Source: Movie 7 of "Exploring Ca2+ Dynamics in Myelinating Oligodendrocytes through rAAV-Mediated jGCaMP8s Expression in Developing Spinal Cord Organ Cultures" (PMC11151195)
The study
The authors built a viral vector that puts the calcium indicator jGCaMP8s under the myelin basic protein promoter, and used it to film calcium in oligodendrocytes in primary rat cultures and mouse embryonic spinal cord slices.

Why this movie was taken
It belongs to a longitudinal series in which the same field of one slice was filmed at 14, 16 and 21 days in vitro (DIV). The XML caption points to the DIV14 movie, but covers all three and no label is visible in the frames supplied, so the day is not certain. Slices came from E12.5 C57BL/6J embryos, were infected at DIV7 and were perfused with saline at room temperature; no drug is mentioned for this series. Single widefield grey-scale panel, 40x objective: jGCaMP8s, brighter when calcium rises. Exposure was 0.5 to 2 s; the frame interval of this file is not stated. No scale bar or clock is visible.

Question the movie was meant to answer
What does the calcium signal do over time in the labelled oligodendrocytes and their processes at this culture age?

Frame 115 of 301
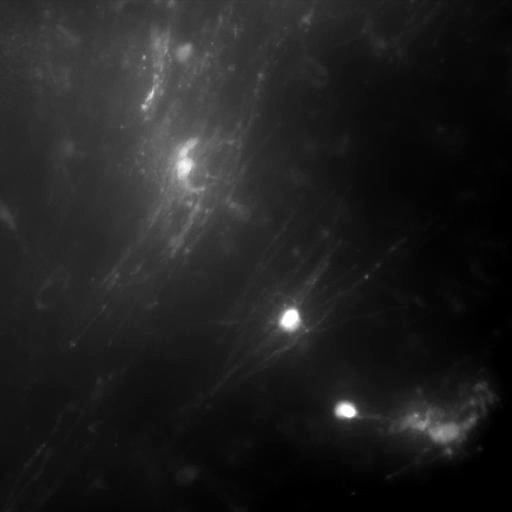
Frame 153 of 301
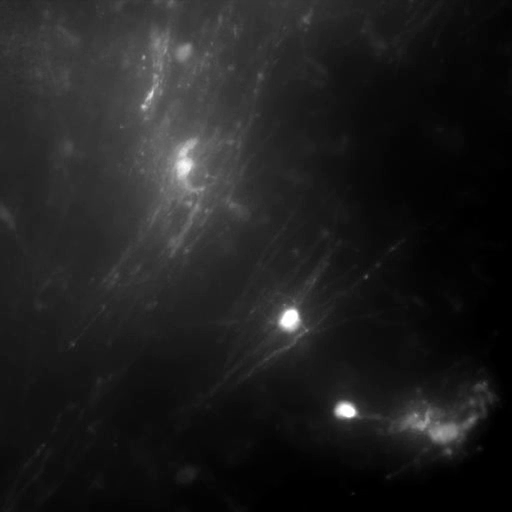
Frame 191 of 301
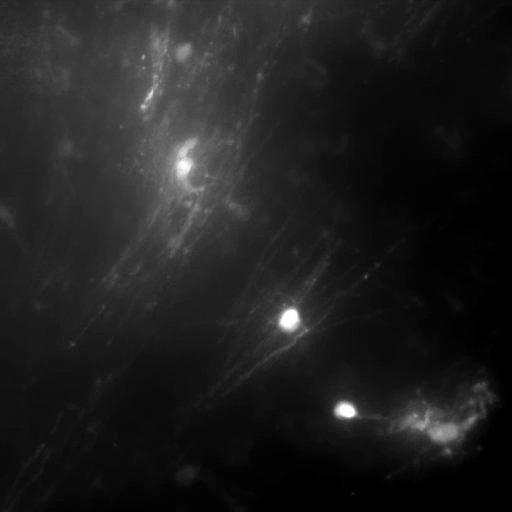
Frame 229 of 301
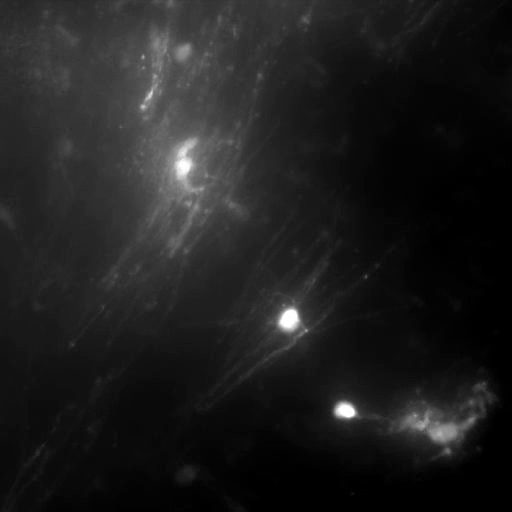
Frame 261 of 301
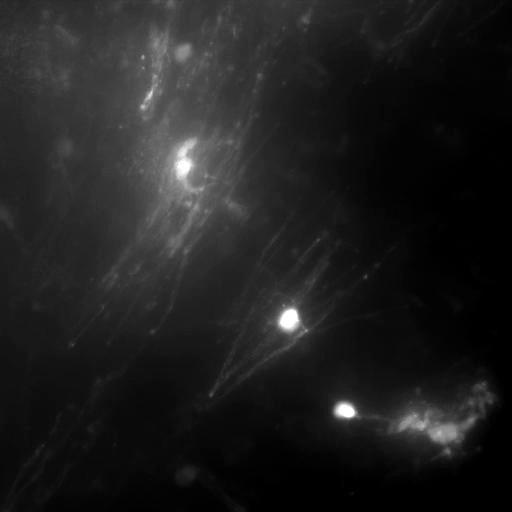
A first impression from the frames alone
Calcium starts partway along one strand, creeps both ways, then stays high. Seen: a stretch outside the soma lights at about frames 108-113. The part nearer the soma follows by about 125-143 and the outer length fills in until about 190. The continuation past the junction spot clears at about 165-172. The strand is still bright at the end, while parallel neighbours change much less. Established: brief local calcium transients in oligodendrocyte processes and young sheaths are known, and long, large events have been linked to sheath shortening in other systems. Inference: a slow front that latches on resembles neither a brief transient nor a fast store-release wave. It could be a bistable high-calcium state recruited length by length, sustained entry with failing extrusion, or early injury of one sheath. If each frame is a separate exposure of at least 0.5 s, the spread takes at least about 40 s.

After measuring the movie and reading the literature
One myelin strand lights stepwise and stays bright
In one strand of one myelin-forming cell in a cultured spinal cord slice, the calcium signal rose first partway along, spread in steps in both directions over about 80 frames (probably minutes), and was still high when filming ended; most other paths traced did not do all three.

In one oligodendrocyte in a mouse spinal cord slice, one strand brightens partway along at frames 108-111. The part nearest the junction spot beside the soma follows at about 134-144 and the outer part between about 126 and 190; the strand is still bright at the end. Scaling each segment to its own plateau keeps the order, apart from two noisy bins. Two neighbouring strands stay nearly flat to frame 225, which argues against focus and drift, although a small drift coincides with onset.

Two corrections. The spread is a few steps, each over tens of pixels, rather than a creep. 'Stays high' means only to the end of the clip. Matching Fig. 4K to the movie gives about 2.4 s per frame, and a 10-min clip gives 2.0 s, so the spread took roughly 100-200 s and the high phase at least about 385 s. This is inferred, and the paper's stated 0.03 Hz disagrees.

How general is it? Of ten brightening paths traced in Movies 7-9, selected because they were bright, three start at an inner point and spread both ways, five spread mainly one way or in parts, and two light nearly at once. Of five that could be followed for 100 frames or more, only this strand held its full level; three held in part and one mostly decayed at its early part. A distal spot in the same movie returned to baseline. These counts speak against a general latching state. Movies 3 and 4 received only a pixelwise test, which suggests events there return more often.

Seen: place, order, steps and persistence to the end in one strand. Untested: that calcium alone changed, and every mechanism, including bistability, sustained entry and failed extrusion. Those need a calcium-insensitive label, calcium-free or store-depletion runs and a light-dose control, none of which is in these files. Light- or temperature-driven loading stays open, as mean fluorescence rises in Movie 9. Early injury is unlikely: the cell and a matching strand reappear in the later movies, and the authors mark lengthened sheaths on this cell, but the match is by geometry.

The paper reports long DIV14 events as averages up to about 500 s, not their spread. Its Fig. 4K traces return to zero where one sheath in the movie remains at +82%; ROI or baseline choices may explain this. The nearest other paper opened separates long events in nascent sheaths from transients in established ones. The paper on waves in early internodes was not readable. I rate this a real but modest new case of a known kind.

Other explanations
1) Calcium loading driven by light or room temperature, including a reversible stress response: about 0.20. For: mean frame value rises 26 to 32 in Movie 9 and slightly in Movie 8, and neighbours rise late in Movie 7. Against: some events reverse; mean falls in Movies 3 and 4. No dose control. 2) Early irreversible injury or imminent loss of the strand: about 0.05. Against: the same cell and a matching junction and strand are seen in Movies 8 and 9, and Fig. 4K arrows, one at the junction region, mark sheaths said to have lengthened. Matching is by geometry, so survival of this strand is inferred. 3) Focus, tilt or drift: about 0.07. For: drift coincides with onset. Against: flat neighbours, middle-outward order, stable plateau. 4) Two or more overlapping processes rising in turn: about 0.06; the steps are compatible and widefield cannot exclude it. 5) Compression or display artefact: about 0.02; the change is local and lasting.

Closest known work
Nearest opened: PMC11151195 (source): same cell; long events as statistics; what is left is the space-time pattern on one strand. PMC12148935 (opened, passages): myelin calcium imaged at 1 Hz for about 7 min in zebrafish; it distinguishes transients in established sheaths from earlier-described high-amplitude, long events in nascent sheaths about 5 um long, linked to retraction. Differs in species and sheath stage, and no minutes-long both-way stepwise spread in the passages read. PMC10767123 (opened, passages): oligodendrocyte calcium promotes sheath extension; no such plateau in the passages read. PMC6771819 (abstract only): neuronal input drives calcium entry in developing oligodendrocytes. Not read: Baraban 2018 (PMC5742537, not in the open collection); Krasnow 2018 (PMC6478117, not tried); Battefeld 2019, whose title names microdomain transients and waves in early internodes, cited by the source and not found. Because that title names waves, spread along internodes should be treated as probably known. PMC6293966 was a wrong guess, unrelated.

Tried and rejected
First registration on a large box left soma crescents because drift differs across the field; redone on the soma. Front speed not fitted: steps and codec holding make it misleading, and a 40x objective with a 680 um field makes pixel size doubtful. Sheaths lighting at 240-285 in Movie 7 begin within about 60 frames of the end and do not test persistence. Pixelwise final/peak ratio (Movies 7, 8, 9, 3, 4: 0.80, 0.80, 0.53, 0.41, 0.33) is only suggestive: it includes noise and drifting edges, and the gap between Movies 9 and 3 is small. Onset histograms select pixels that start low, and down-going counts are confounded by drift, so neither was used. In the first version I counted Movie 9 as a repeat; it shows staged spread but not a both-way start, so the claim was narrowed.

